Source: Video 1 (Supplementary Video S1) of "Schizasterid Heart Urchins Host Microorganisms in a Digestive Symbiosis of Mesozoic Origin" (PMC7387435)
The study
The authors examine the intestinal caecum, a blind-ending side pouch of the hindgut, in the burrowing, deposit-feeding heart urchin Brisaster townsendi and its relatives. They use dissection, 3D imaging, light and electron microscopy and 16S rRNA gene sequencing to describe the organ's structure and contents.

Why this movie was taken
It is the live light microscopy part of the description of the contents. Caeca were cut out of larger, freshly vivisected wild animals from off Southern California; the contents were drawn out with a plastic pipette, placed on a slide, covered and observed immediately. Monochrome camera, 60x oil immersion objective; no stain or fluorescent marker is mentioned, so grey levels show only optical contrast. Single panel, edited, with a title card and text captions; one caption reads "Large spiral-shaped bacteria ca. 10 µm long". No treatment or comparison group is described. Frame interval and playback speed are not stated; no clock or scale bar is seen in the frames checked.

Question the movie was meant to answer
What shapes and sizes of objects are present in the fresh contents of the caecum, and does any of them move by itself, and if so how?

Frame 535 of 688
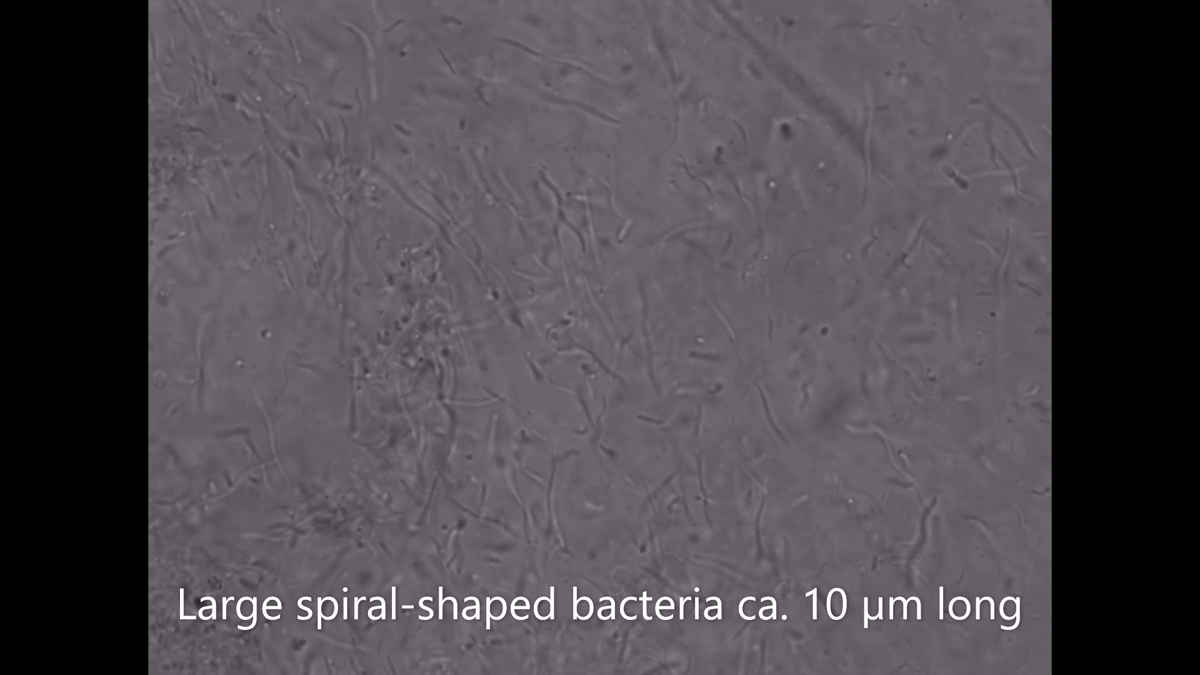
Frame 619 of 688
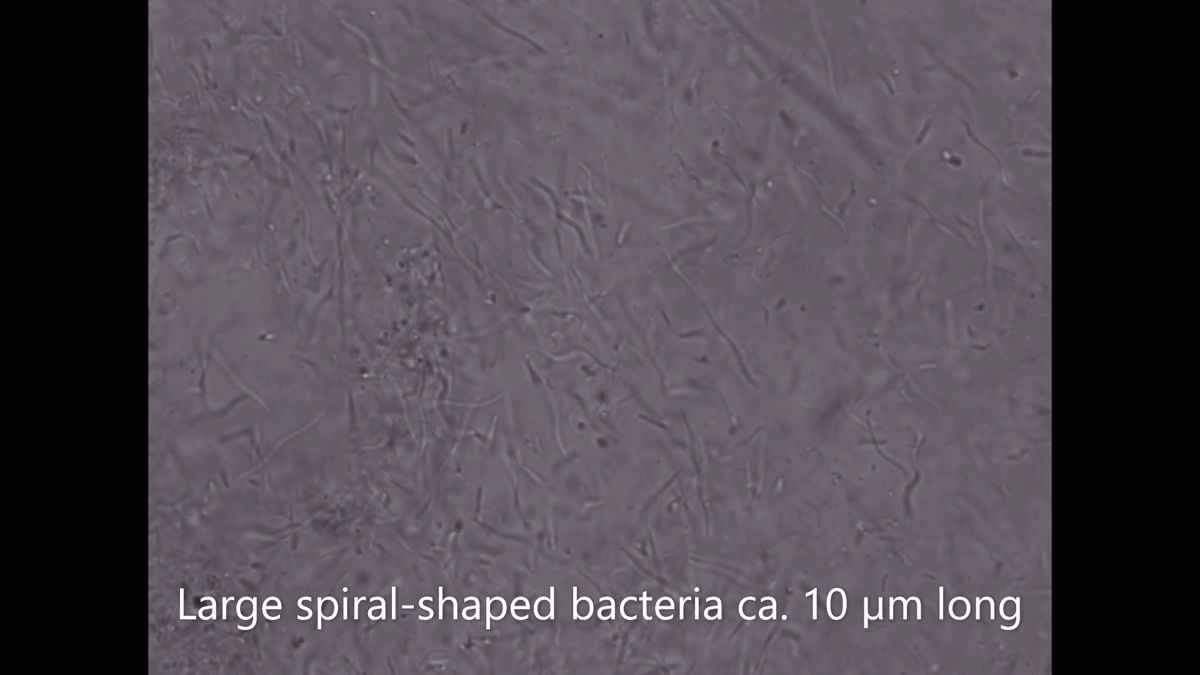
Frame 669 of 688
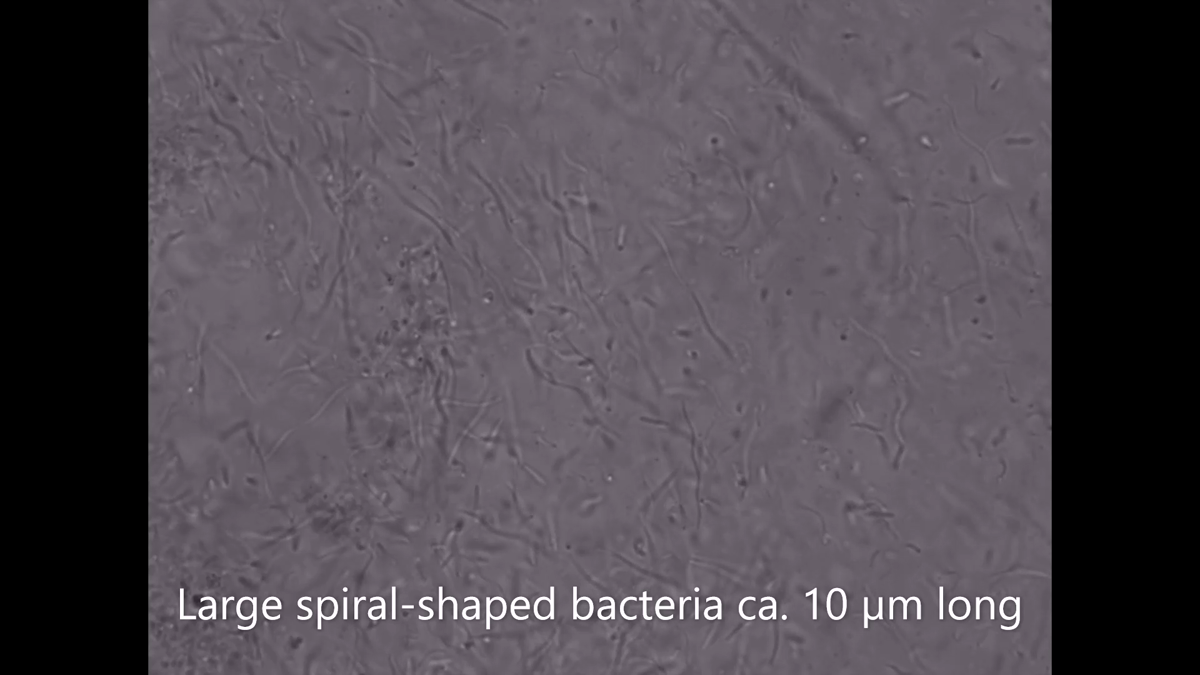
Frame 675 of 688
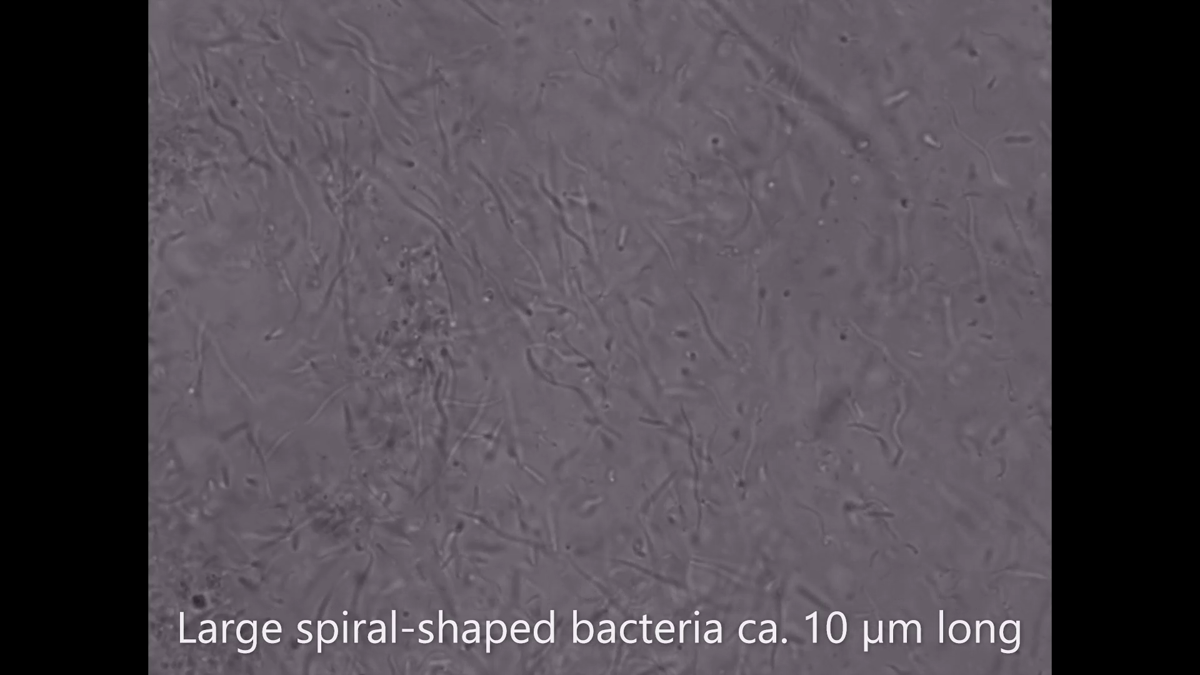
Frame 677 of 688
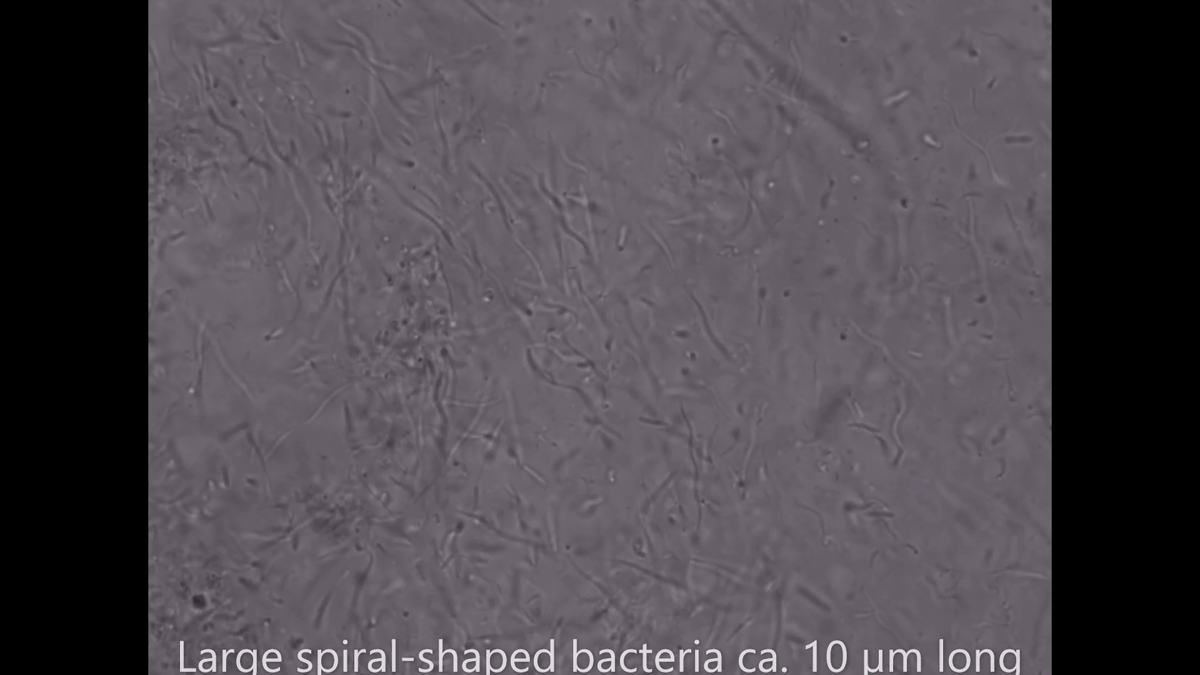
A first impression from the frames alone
A dark wavy cell crosses the open fluid toward the clump, on a heading unlike the far-side swimmers. Seen: a dark wavy cell is faint near the field edge at 601. It is sharp and strongly bent at 619 to 620, lies farther toward the clump at 639, and appears to reach a small star-shaped tangle by about 658 to 669. The hinged pair and bright granule stay put. The far-side swimmers approach the clump's side from the opposite flank, so one uniform flow cannot easily carry both. The summary's statement that most travelling cells share one heading therefore needs qualifying. Inference: independent swimming is likely. Attraction to the clump, or flow converging there, is only a guess.

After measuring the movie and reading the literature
One wavy bacterium crosses a nearly still gap
In fluid from a heart urchin's gut pouch, one long wavy bacterium moved lengthwise across a gap while none of 25 small objects near its path went along with it, so it very probably moved by itself, but nothing shows it was drawn to the clump it approached.

What cannot be tested comes first: there is one movie, no clock and no scale bar, so the event cannot be repeated or given a true speed, and flow at the cell's own depth is not measured directly. The claim concerns one cell.

The fluid from the caecum is crowded with wavy cells, clumps and small rods. A dark wavy cell is blurred near the left edge at 577-597, sharpens and kinks at 615-633, slides across a pale rod, and its tail reaches a star-shaped tangle by about 669-673. Front and tail advance at 5.9 and 5.0 pixels per source image up to 633, the tail at 5.9 afterwards. The same search finds at most 1.5 on this path in four earlier windows, and 0 of 150 random paths elsewhere combine such speed with a clear peak, although 3 of 150 match its peak ratio at other speeds.

The surroundings do not go along. Of 25 compact objects beside the path, none moves in the cell's direction at 2.5 pixels per image or more; the highest is 0.59. A free-looking dark dot goes up and left while the cell goes up and right. By eye, three other cells in the gap move at other speeds, one of them up-left. I infer self-propulsion, about 90%. Swimming, gliding on the glass, the motor and the species are untested.

Some results go against a tidy story. The dark front stalls from 633 to 649 while the tail continues, so the front's arrival is inferred from a pale outline. The granule drifted partly the cell's way late on, and the hinged pair shifted about 9 pixels.

The first reader compared this cell with far-side "swimmers". Compact objects on the far right drift together up-left at 0.6-1.1 pixels per image from 343 to 673, while the near-side median is close to zero. Part of that far-side heading is probably passive drift. The case for self-movement rests on the near-side neighbours.

Attraction is not supported. The star is there before the cell. Three of four near-side movers head roughly toward the clump side and one across it; four is too few, and cells entering at the edge must head inward. Far-side drift misses the clump by a median 48 degrees.

The paper already calls these ca. 10 µm cells motile and cites this video; figures 1-4 plot no motion. Lengthwise travel with changing shape is known in other spirochetes, and crawling on surfaces too. The finding is real but ordinary.

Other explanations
1. Carried by flow, about 7%. For: a steady drift exists, and flow at the cell's own depth is unmeasured. Against: the drift is on the far right (0.6-1.1 px/img up-left at x>880), median near 0 at x<330; 0 of 25 near objects match. 
2. Different cells mistaken for one, about 3%. For: front lost at 633-649. Against: overlapping positions in every image and a continuous tail edge. 
3. Attraction to the clump, about 5%. For: 3 of 4 near-side movers (including this cell) head up-right, roughly toward the clump side. Against: 1 of 4 heads up-left, across that line; entry from the edge forces an inward heading; n = 4, three by eye. 
4. Flow converging on the clump, about 2%. For: on both sides the mean cosine to the clump is positive (0.44 far, 0.40 near). Against: far-side fast tracks (88 of 134) share one heading but miss the bearing by a median 48 degrees; near side, 8 of 17 tracks exceed 0.4 px/img but head mostly straight up (-76 degrees), missing by -44 degrees.

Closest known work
Nearest: PMC7387435 (source, opened): same movie, already states that the ca. 10 µm spirochetes are motile. Left as new: only the track of one cell, the count of still neighbours and the far-side drift, all description. 
PMC5064287 (opened, passages): Spirochaeta thermophila swims at 33 +/- 8 µm/s while changing between straight, spiral and bent shapes; same kind of movement, other species, calibrated. 
PMC2237901 (opened, passages): Borrelia burgdorferi sliding lengthwise across a platelet at about 27 µm/s, cites 4.25 µm/s in liquid. 
PMC7419657 (opened, passages): Leptospira swim, adhere or crawl on surfaces; covers the gliding alternative. 
PMC7058685 (opened, passages): Spirochaeta in Abatus agassizii gut tissue by sequencing; no motility filmed in the passages read.

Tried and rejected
Shear fit on the two pale rods: one peaked at the search limit (3.0, ratio 3.2), the other weakly (1.9, ratio 2.3), so their motion is by eye only. Peak/median ratio as proof on its own: rejected, 3 of 150 random paths reach it. Tracking the front after 633 by dark or bright signal: not clean. Template tracking of the star and left rod pair: correlations fall to 0.4-0.7, not used. Heading test for many wavy cells: not run; only compact objects could be tracked automatically. Automatic track of the short rod: never reached because the script failed; read by eye. No calibration attempted.

